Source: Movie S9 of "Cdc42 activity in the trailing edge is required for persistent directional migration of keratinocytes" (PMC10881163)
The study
The authors use live imaging, activity sensors and siRNA knockdown to ask how Rho GTPases, in particular Cdc42, act in migrating normal human epidermal keratinocytes (NHEK, neonatal, primary cells) in culture.

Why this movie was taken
It belongs to the single-cell tracking experiments. Left panel: a cell treated with non-targeting control siRNA. Right panel: a cell treated with Cdc42 siRNA (#6). Measurements were made 72 h after siRNA treatment; for migration the cells were stimulated with EGF (100 ng/ml) for 1 h before imaging. Phase contrast with a 20x objective, no fluorescent marker. The coloured dot and growing line (cyan left, red right) are the migration track of the cell, starting at t = 0, drawn by manual tracking. One frame per minute, 120 frames; the printed clock runs from 00:00 to 01:59 (read as h:min). The scale bar length is not stated for the movie; the related figure panel uses 20 µm.

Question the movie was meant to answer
Does depleting Cdc42 affect how keratinocytes move and how their shape and edges behave over time, and if so, how?

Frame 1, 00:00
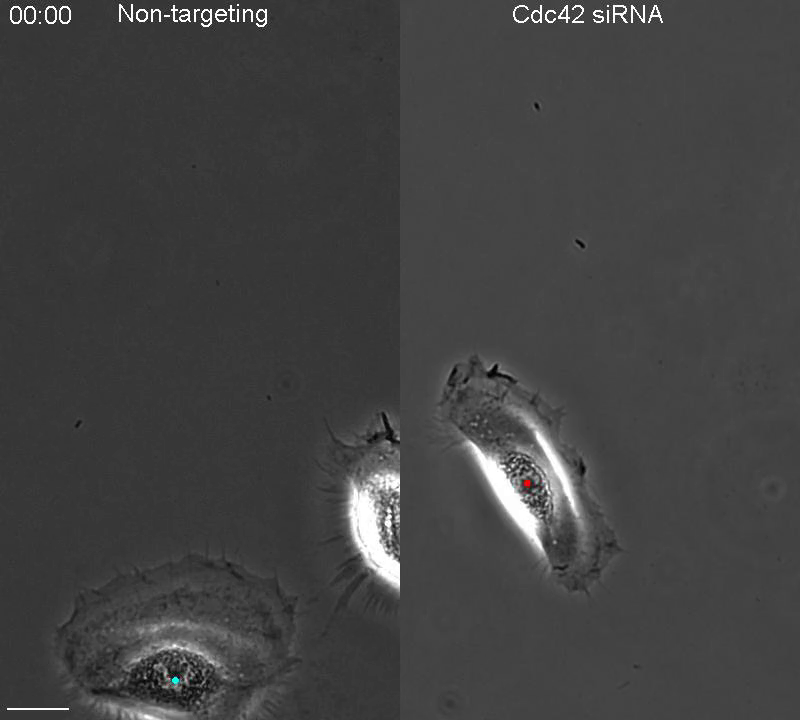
Each of these epidermal keratinocytes is a machine for crawling. Arp2/3-branched actin, driven mainly by Rac, pushes a thin lamellipodium forward. Integrin adhesions grip the substrate, and myosin contraction brings the nucleus and rear along. EGF, given an hour earlier, is the kind of signal that sends keratinocytes into a wound. Cdc42 is known from other cells for promoting filopodia and helping to set and hold a polarity axis. In this study's activity-sensor movies of motile keratinocytes, though, the Cdc42 signal is brightest along the trailing edge, while the Rac signal is brightest at the front. Cdc42 can also drive contraction, through MRCK kinases that phosphorylate myosin light chain (PMC3940853), so depletion might weaken the rear as much as the front.

Both tracked cells already look polarized. The control cell has spread a broad, thin fan ahead of its granular, nucleus-containing body, which sits close to the opposite margin: the classic crawling shape. The Cdc42-depleted cell is narrower and elongated, with thin lamella along one long side and around both ends. Its other long side is smooth and has an intense phase halo, suggesting a thick, steep, probably contractile rear. Dark folds at its edge look like ruffles, and short spikes persist, so depletion has not abolished fine protrusions, though residual Cdc42 could explain that. Fibres beside its rear margin are probably retraction fibres. One frame cannot show whether either polarity lasts, and shape varies between untreated cells too.

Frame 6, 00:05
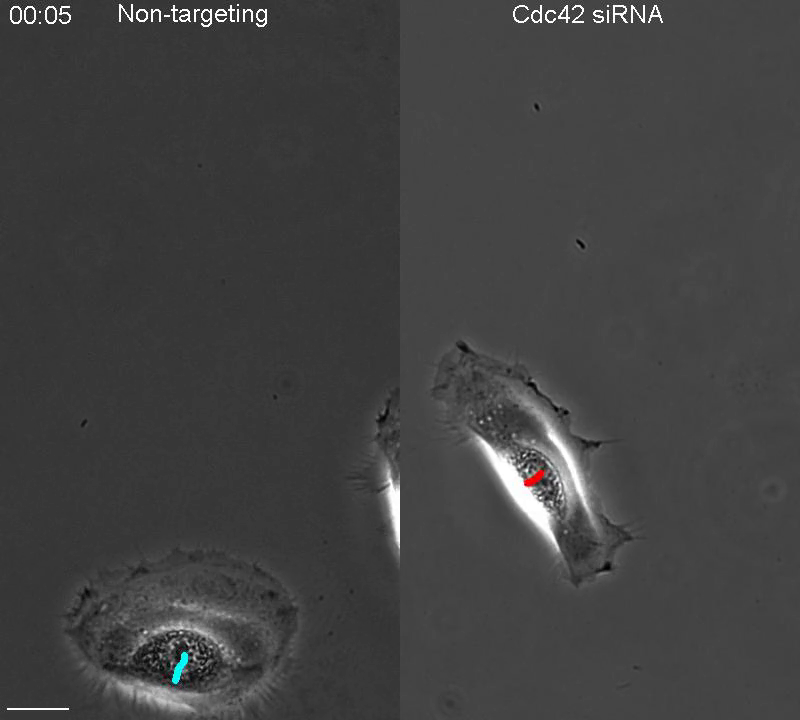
Both cells are moving toward their thin side, so the polarity read at the start was real, but they use their fronts differently. The control cell is hauling its body forward: the nucleus region advances well into the lamella and the visible part of the rear follows, while the front edge gains much less ground, so the fan ahead of the nucleus shortens. That fits adhesions holding the front as myosin pulls the body up. The fan's edge stays broad and continuous, with a dark ruffle appearing at one flank.

The Cdc42-depleted cell's body also shifts toward its thin long side, about half as far as the control's, and roughly half of that comes in the first two minutes. Its front and rear advance by about the same amount as its nucleus, so the cell shifts without changing thickness. The front then loses continuity: the lamella folds into dark ruffles and draws back between points that stay out, leaving a tapering spike midway and a pointed corner at one end. Probably protrusion is faltering locally, with parts of the edge poorly anchored. Five minutes cannot separate a Cdc42 effect from ordinary protrusion–retraction cycling.

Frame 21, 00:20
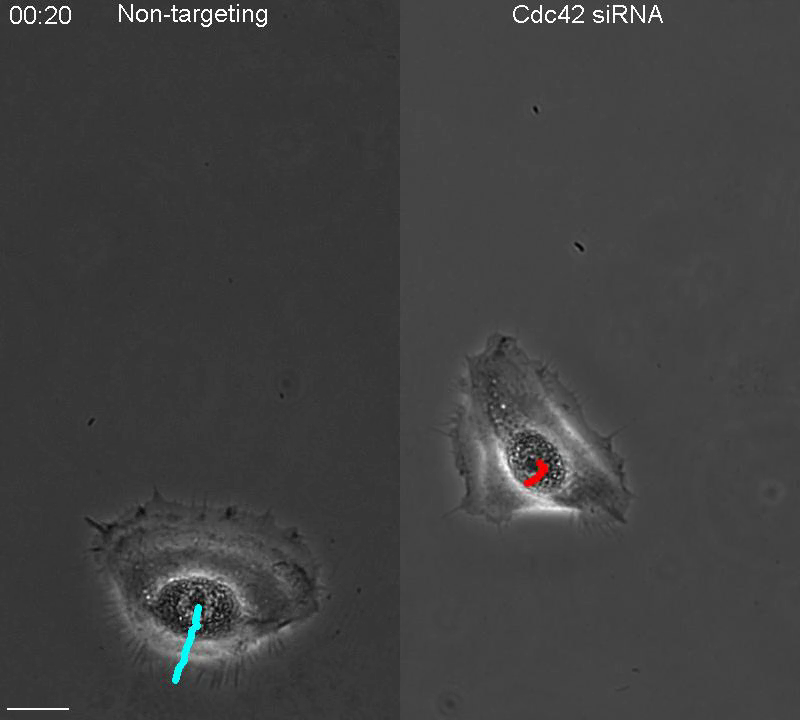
The Cdc42-depleted cell loses the distinction between front and rear. Around 00:08 a small dark ruffle breaks out of its thick rear margin beside the nucleus. By 00:12 the ruffle has spread into a thin lamella, and it then widens along that side. The bright halo there fades as the margin flattens, so this rear was not a stable contractile one. Because the original front keeps its lamella, the cell becomes triangular, with a smooth concave edge, probably under tension, between the new lamella and one old end. Opposing protrusions would explain why the nucleus nearly stops as the ruffle emerges, then drifts on a new heading, covering about a third of the control's distance overall. Probably Rac–Arp2/3 activity escaped contractile restraint at the rear. In this study's sensor movies, active Cdc42 lines the keratinocyte rear and is weaker there after depletion, so a slackened Cdc42–MRCK–myosin rear is one plausible reason, but normal keratinocytes may also turn this way.

The control cell keeps one front. Its leading edge and rear now advance together, holding the fan's length and leaving probable retraction fibres behind, while the track stays nearly straight. Spikes dot both cells' edges, so the contrast lies in where protrusion is allowed.

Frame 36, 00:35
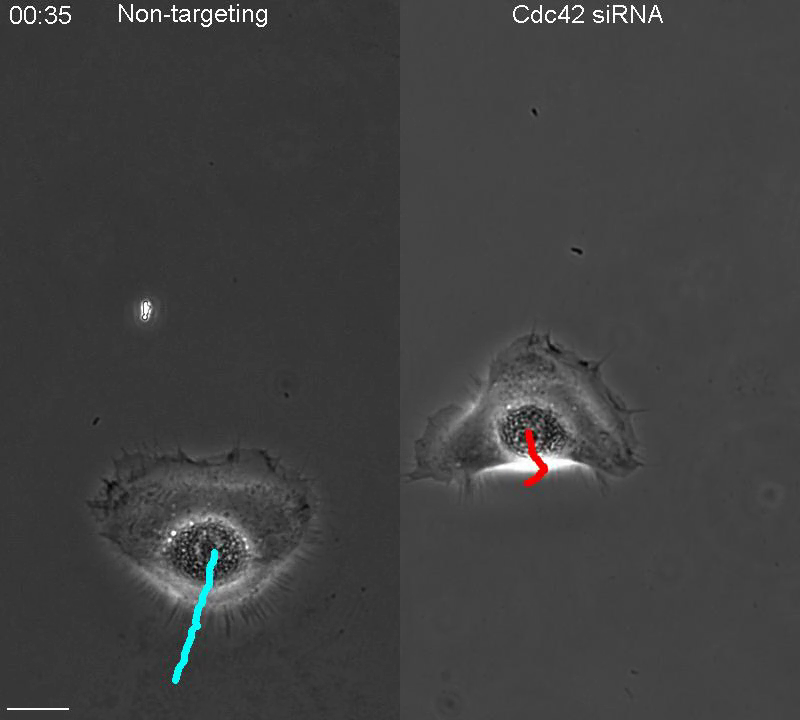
The Cdc42-depleted cell rebuilds a rear, but in a new place, so its loss of polarity was temporary. The concave edge between its new lamella and one old end, which looked tense earlier, lengthens and its halo brightens, consistent with a thick, actomyosin-rich margin pulling inward. The nucleus moves away from it steadily throughout, on a sharply different heading, and covers a little over half the control's distance.

The far end, now effectively the front, gains almost no ground, so this is mainly rear retraction. Protrusion goes sideways instead: the side lamella ruffles, then withdraws along its upper part, leaving retraction fibres, while its lower corner pushes outward from about 00:30. Several lobes probably compete for Rac–Arp2/3 activity with none dominating. The cell can therefore still polarize; what it may lack is persistence of one axis, though a single cell cannot prove that.

The control cell advances farther, its front, body and rear gaining similar ground along the same axis, with trailing fibres behind a tapering rear.

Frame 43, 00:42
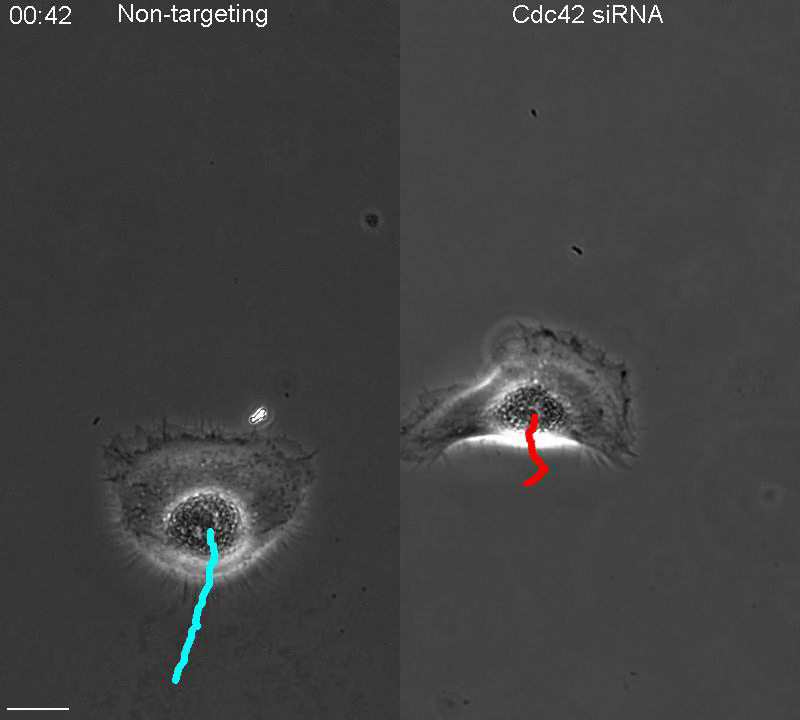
The Cdc42-depleted cell keeps its rebuilt axis and now crawls along it about four-fifths as far as the control over these seven minutes. Its bright, concave rear, probably an actomyosin-rich margin, sweeps forward with the nucleus behind the same front. That front now gains some ground, though less than the rear, and spreads toward one flank, absorbing spikes into a broader, ruffled lamella. Depletion therefore leaves protrusion, rear contraction and short-term directionality workable.

It does not settle on one front, though. The side lobe folds into a dark ruffle by 00:37, then respreads and stretches outward into an arm that reaches the panel boundary. A thick, bright ridge separates it from the main lamella. Probably two Rac–Arp2/3-driven protrusions coexist, pulling the body broad.

The control cell's front, body and rear advance by similar amounts, the front only slightly behind, while its flanks draw in and the fan narrows by roughly a tenth. Ruffles line the leading edge, yet protrusion keeps yielding ground, and the path bends only slightly.

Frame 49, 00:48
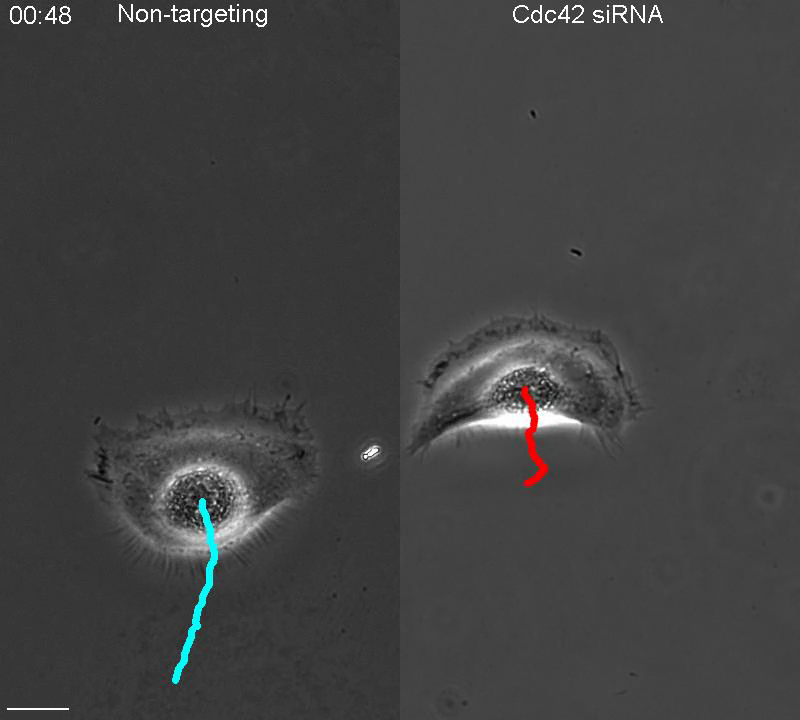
The Cdc42-depleted cell resolves its two competing protrusions into one front. Lamella spreads into the notch between the side arm and main lobe from 00:43, and by 00:45 the arm's tip has pulled back from the panel boundary. By 00:48 a continuous, ruffled rim arcs around the nucleus, opposite the bright concave rear. The original front's crest gains little, so most new protrusion fills the gap, probably as Rac–Arp2/3 activity joins along the edge. Its nucleus now travels nearly as far as the control's, so low Cdc42 does not prevent a crescent-shaped, fully polarized state; the question is how long it lasts.

The control cell's body and rear advance farther than its front, so the fan shortens by roughly a tenth, probably because contraction briefly outpaces net protrusion, and its path curves gently. One side of its rear straightens and brightens, probably under actomyosin tension, and the body veers away from it while both front corners ruffle.

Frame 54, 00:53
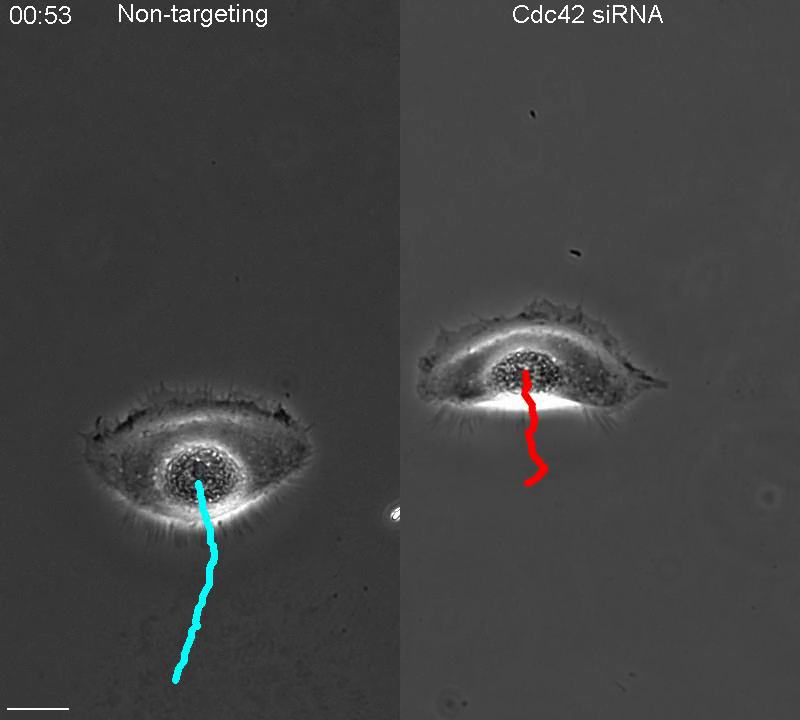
The Cdc42-depleted cell keeps its single front and tidies up its rear. One trailing horn of the crescent lets go mostly between 00:49 and 00:51. It shortens into a blunt flank and leaves thin retraction fibres, so adhesions there probably released under actomyosin tension. With the horn drawn in, the bright rear margin becomes less concave, and the front, nucleus and rear advance by similar amounts. The nucleus covers about three-quarters of the control's distance on a nearly straight path, so low Cdc42 still allows coordinated crawling and rear release. The flanks remain restless: a fine spike appears briefly on one at 00:52, and the opposite corner is drawn into a point by 00:53.

The control cell's rear gains slightly more than its front, making it shorter and lens-shaped, with a rear that is now nearly symmetric. Its leading edge folds into dark ruffles toward both corners, probably where lamellipodium lifts instead of adhering, yet the front does not split.

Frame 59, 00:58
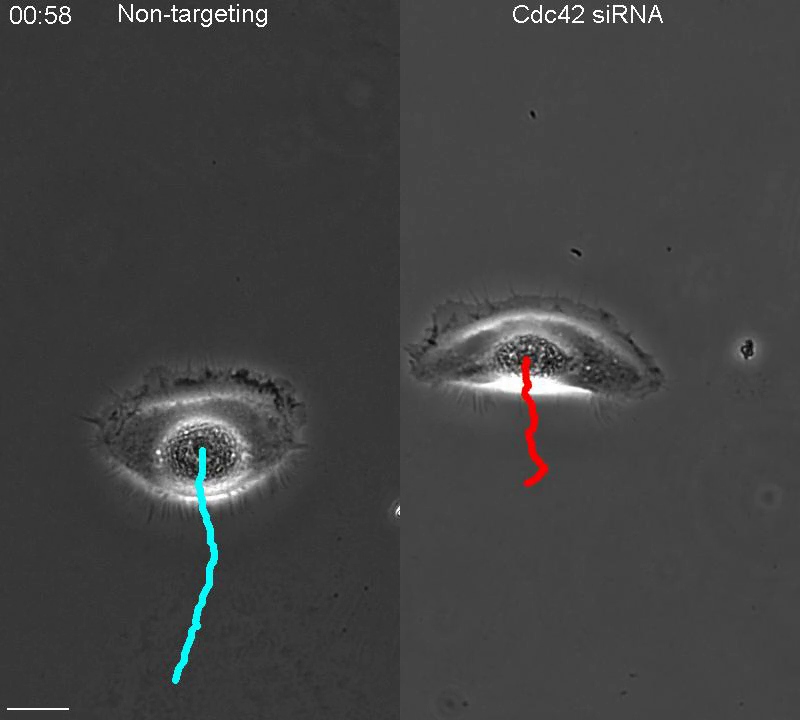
The Cdc42-depleted cell keeps its single front and axis, but its crawling begins to slow: its nucleus covers about two-thirds of the control's distance. Its leading crest gains little while the bright rear closes in, so the cell becomes a flatter, wide crescent. The rear is probably still contracting, so the brake seems to be weak net protrusion in front. Protrusive activity continues at the flanks. One corner ruffles darkly and reaches outward by 00:56. On the other, the spike draws in and a thin sheet spreads at 00:56, then mostly folds back within two minutes, probably because new adhesions failed to hold it. Polarity therefore persists while speed drops slightly, and so small a change could be ordinary fluctuation.

The control cell moves its front, body and rear forward together, and its path straightens. Its lamella repeatedly spreads and folds into ruffles, especially toward one corner, yet these cycles still yield net advance. Ruffling alone thus does not explain the difference.

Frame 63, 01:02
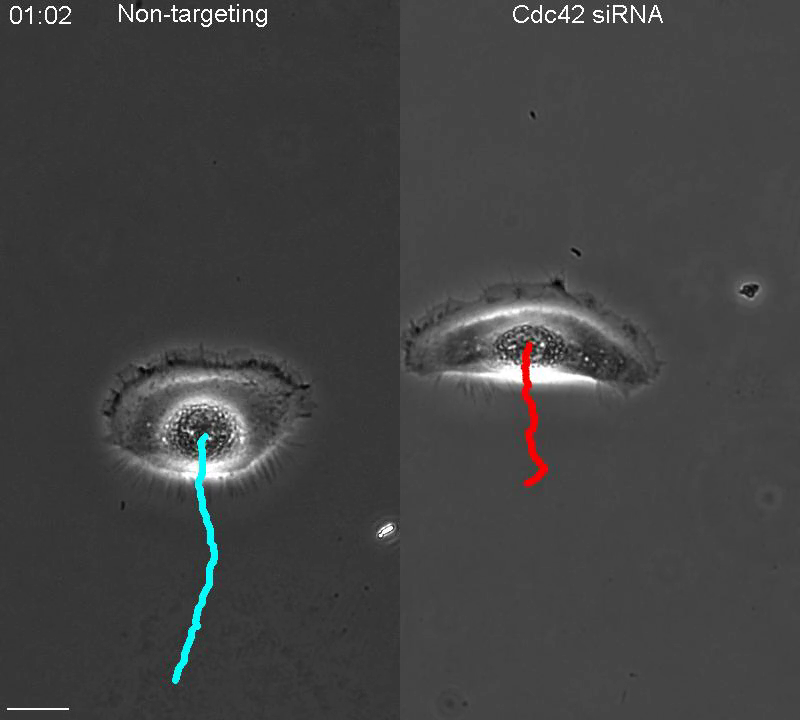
The Cdc42-depleted cell slows further, its nucleus now covering only about half the control's distance, although its shape is still that of a working crescent. Its nucleus and bright rear edge forward by similar small amounts. The front is far from idle: the crest spreads behind fine spikes by 01:01, and one patch folds into a dark knot a minute later. On one flank, the lamella folds into a long, dark ruffle at 00:59, which breaks up as a thin sheet respreads by 01:02. Probably Rac–Arp2/3 activity renews the sheet after poorly anchored lamellipodium collapses backward. The cell therefore loses speed without losing its single front or its smooth rear; weaker pull from the back is one possible reason, but nothing here reports force.

The control cell's front, nucleus and rear advance together at an even pace. One lateral tip draws in to a blunt margin, probably through contraction and adhesion release, while the opposite front corner throws out a pointed ruffle at 01:01 that largely folds back. Neither event interrupts its movement.

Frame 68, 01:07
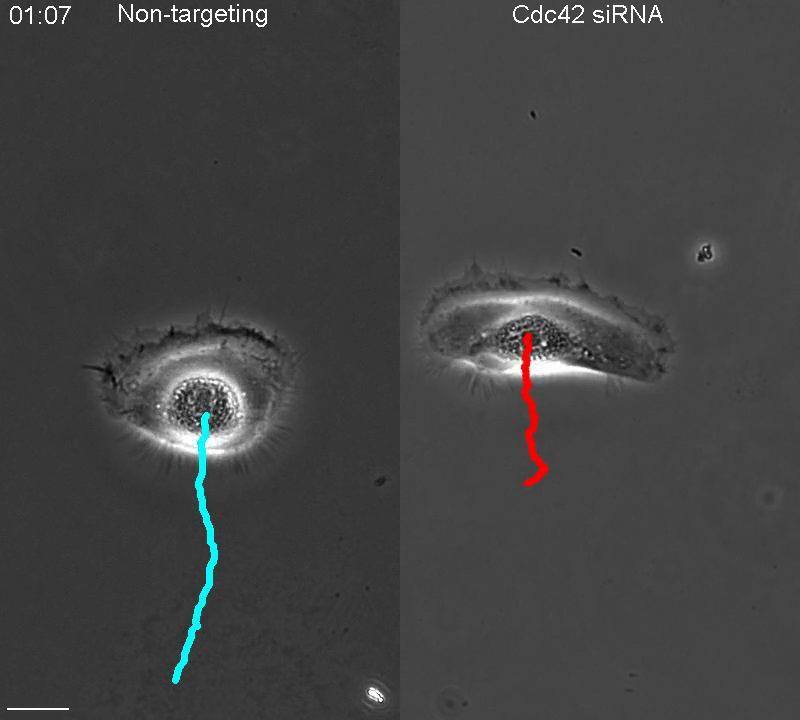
The Cdc42-depleted cell is losing part of its rear again. Beside the nucleus, the thick, bright rear margin dims and flattens over the last two minutes, and by 01:07 a small, thin lobe sits where it was smooth. This resembles the breakout at 00:08, so local Rac–Arp2/3 activity has probably escaped actomyosin restraint, though local relaxation or uneven retraction could look similar. The rest of the rear stays bright and the front keeps its spiky rim, so polarity is weakened locally, not lost. The slowing continues: the nucleus covers only about a quarter of the control's distance while the whole crescent shifts sideways, so speed fell before the rear gave way. One flank folds into a dark ruffle at 01:05, then respreads.

The control cell's front, body and rear advance together without pause, slightly faster than before. One pointed corner draws in to a rounded flank as the opposite one extends a dark spike, yet its rear stays smooth. A second rear breakout in the depleted cell would suggest poorer rear suppression, if this lobe grows.

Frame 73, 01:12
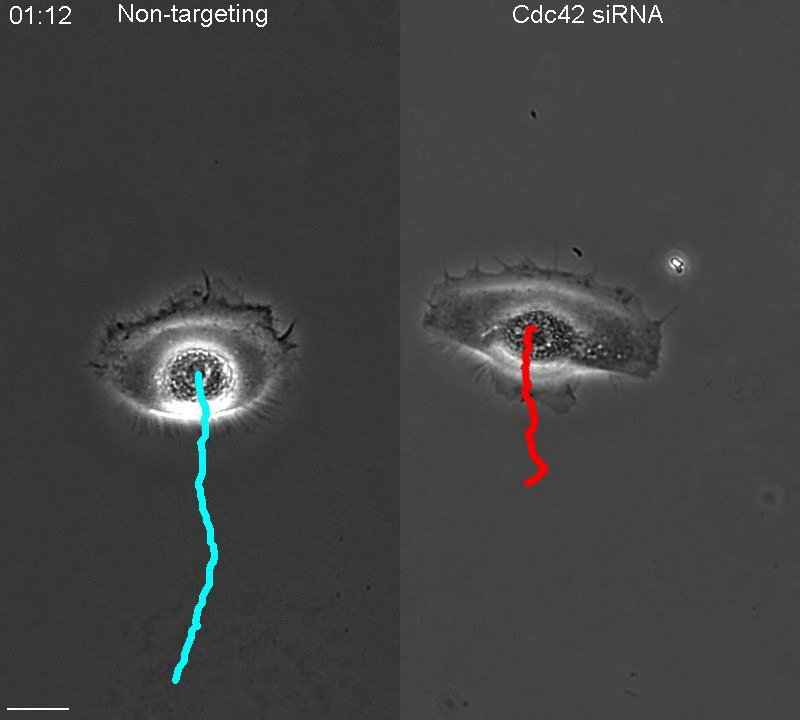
The Cdc42-depleted cell breaks polarity at its rear a second time, and now unmistakably. A small dark ruffle emerges beneath the nucleus around 01:09, and by 01:12 it has spread into a thin lamella pointing back along the track, while the bright rear halo fades. It comes from the bright stretch beside the lobe I flagged at 01:07; that lobe itself flattened into a straight margin as the adjacent flank drew in. The rear can therefore contract in one place while protruding next door, probably because Rac–Arp2/3 activity locally overcomes the restraint of myosin, to which Cdc42 itself may contribute at a keratinocyte's rear. The old front gains little, its edge scalloped between spikes, and the nucleus moves only about a quarter to a third as far as the control's, now mostly sideways. Recurrence strengthens the case for poor rear suppression, though this is still one cell.

The control cell's front, body and rear advance together, at their fastest so far. It ruffles along the front and corners, but its rear stays smooth and bright, so protrusion remains confined.

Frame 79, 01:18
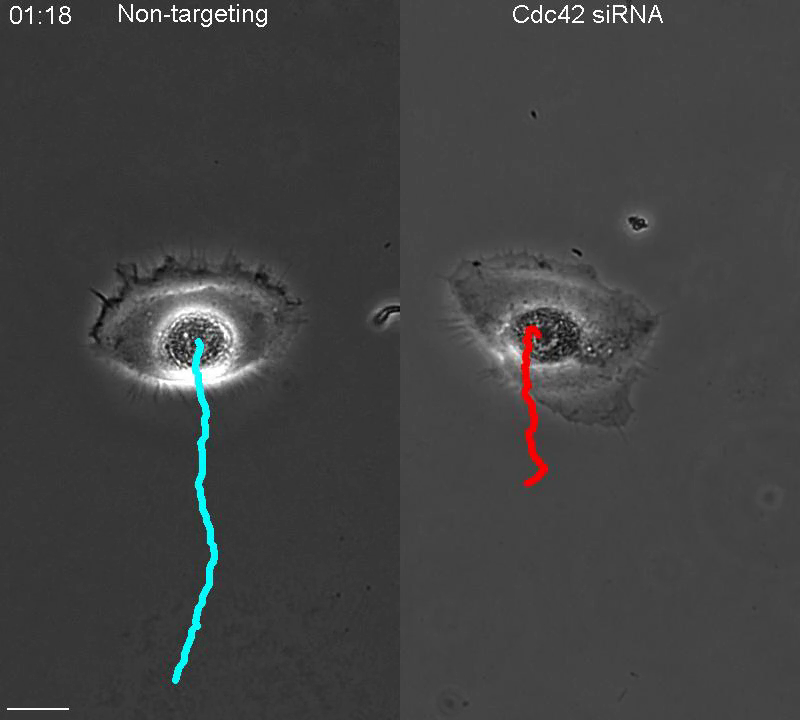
The Cdc42-depleted cell turns its former rear into a second front. The lamella beneath its nucleus folds at its tip around 01:13, then respreads from 01:15 and widens along the rear until it joins the neighbouring flank by 01:18. Most of the bright rear margin fades as it flattens, while a bright patch persists beside the far end. That end draws inward and leaves retraction fibres, so contraction has probably shifted there as Rac–Arp2/3 activity took over the old rear. The original front keeps a thin, spiky rim but gains little. With lamellae on opposite sides, the nucleus moves only about a quarter to a third as far as the control's, and it drifts sideways, away from the patch, so the turn begins while the breakout is still spreading. The cell can still protrude and contract; what fails again is keeping the two apart, which fits unstable polarity but comes from one cell.

The control cell's front, nucleus and rear advance by similar amounts along a nearly straight path. Ruffles and thin sheets come and go at its front and corners, but none breaks through its bright rear.

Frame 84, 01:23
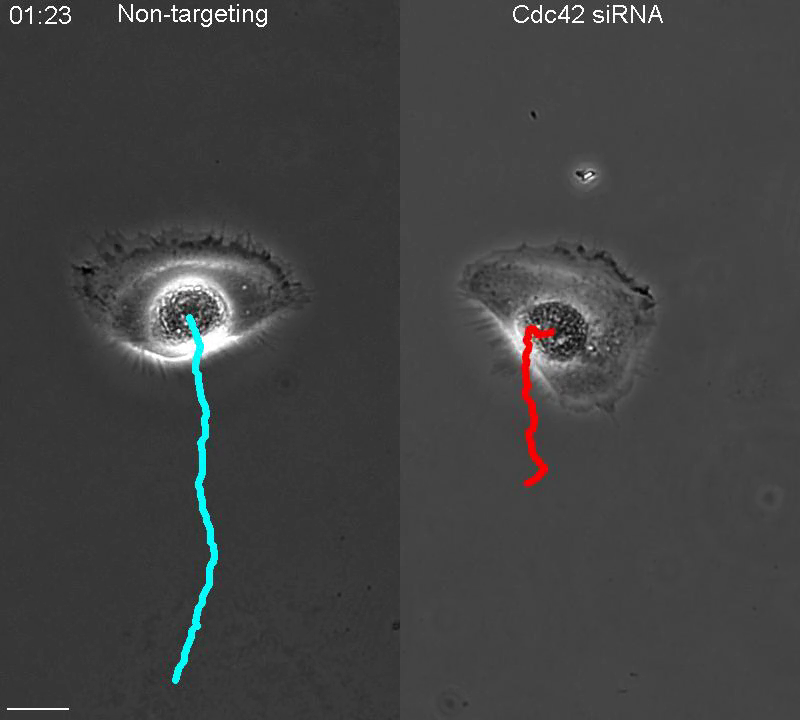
The Cdc42-depleted cell resolves its opposing fronts by choosing a new axis, roughly perpendicular to its old path. The bright patch I noted beside its far end grows into a long, straight-to-concave margin next to the nucleus, clearest from 01:21, and that end draws inward, leaving retraction fibres. This is probably actomyosin contraction consolidating into a new rear, as it did around 00:28. Away from it, the notch in the old front fills with lamella and is edged by a dark ruffle by 01:23. The former-rear lobe loses its pointed corner and merges into the rounded front, so it has not taken over as an independent front. The nucleus continues its sideways drift, covering about two-fifths of the control's distance. The cell can still polarize, but this second breakout and turn again points to poor axis persistence.

The control cell's nucleus and rear gain slightly more than its front. One side of its bright rear straightens and the path veers slightly away from it, so the cell steers without opening a second front.

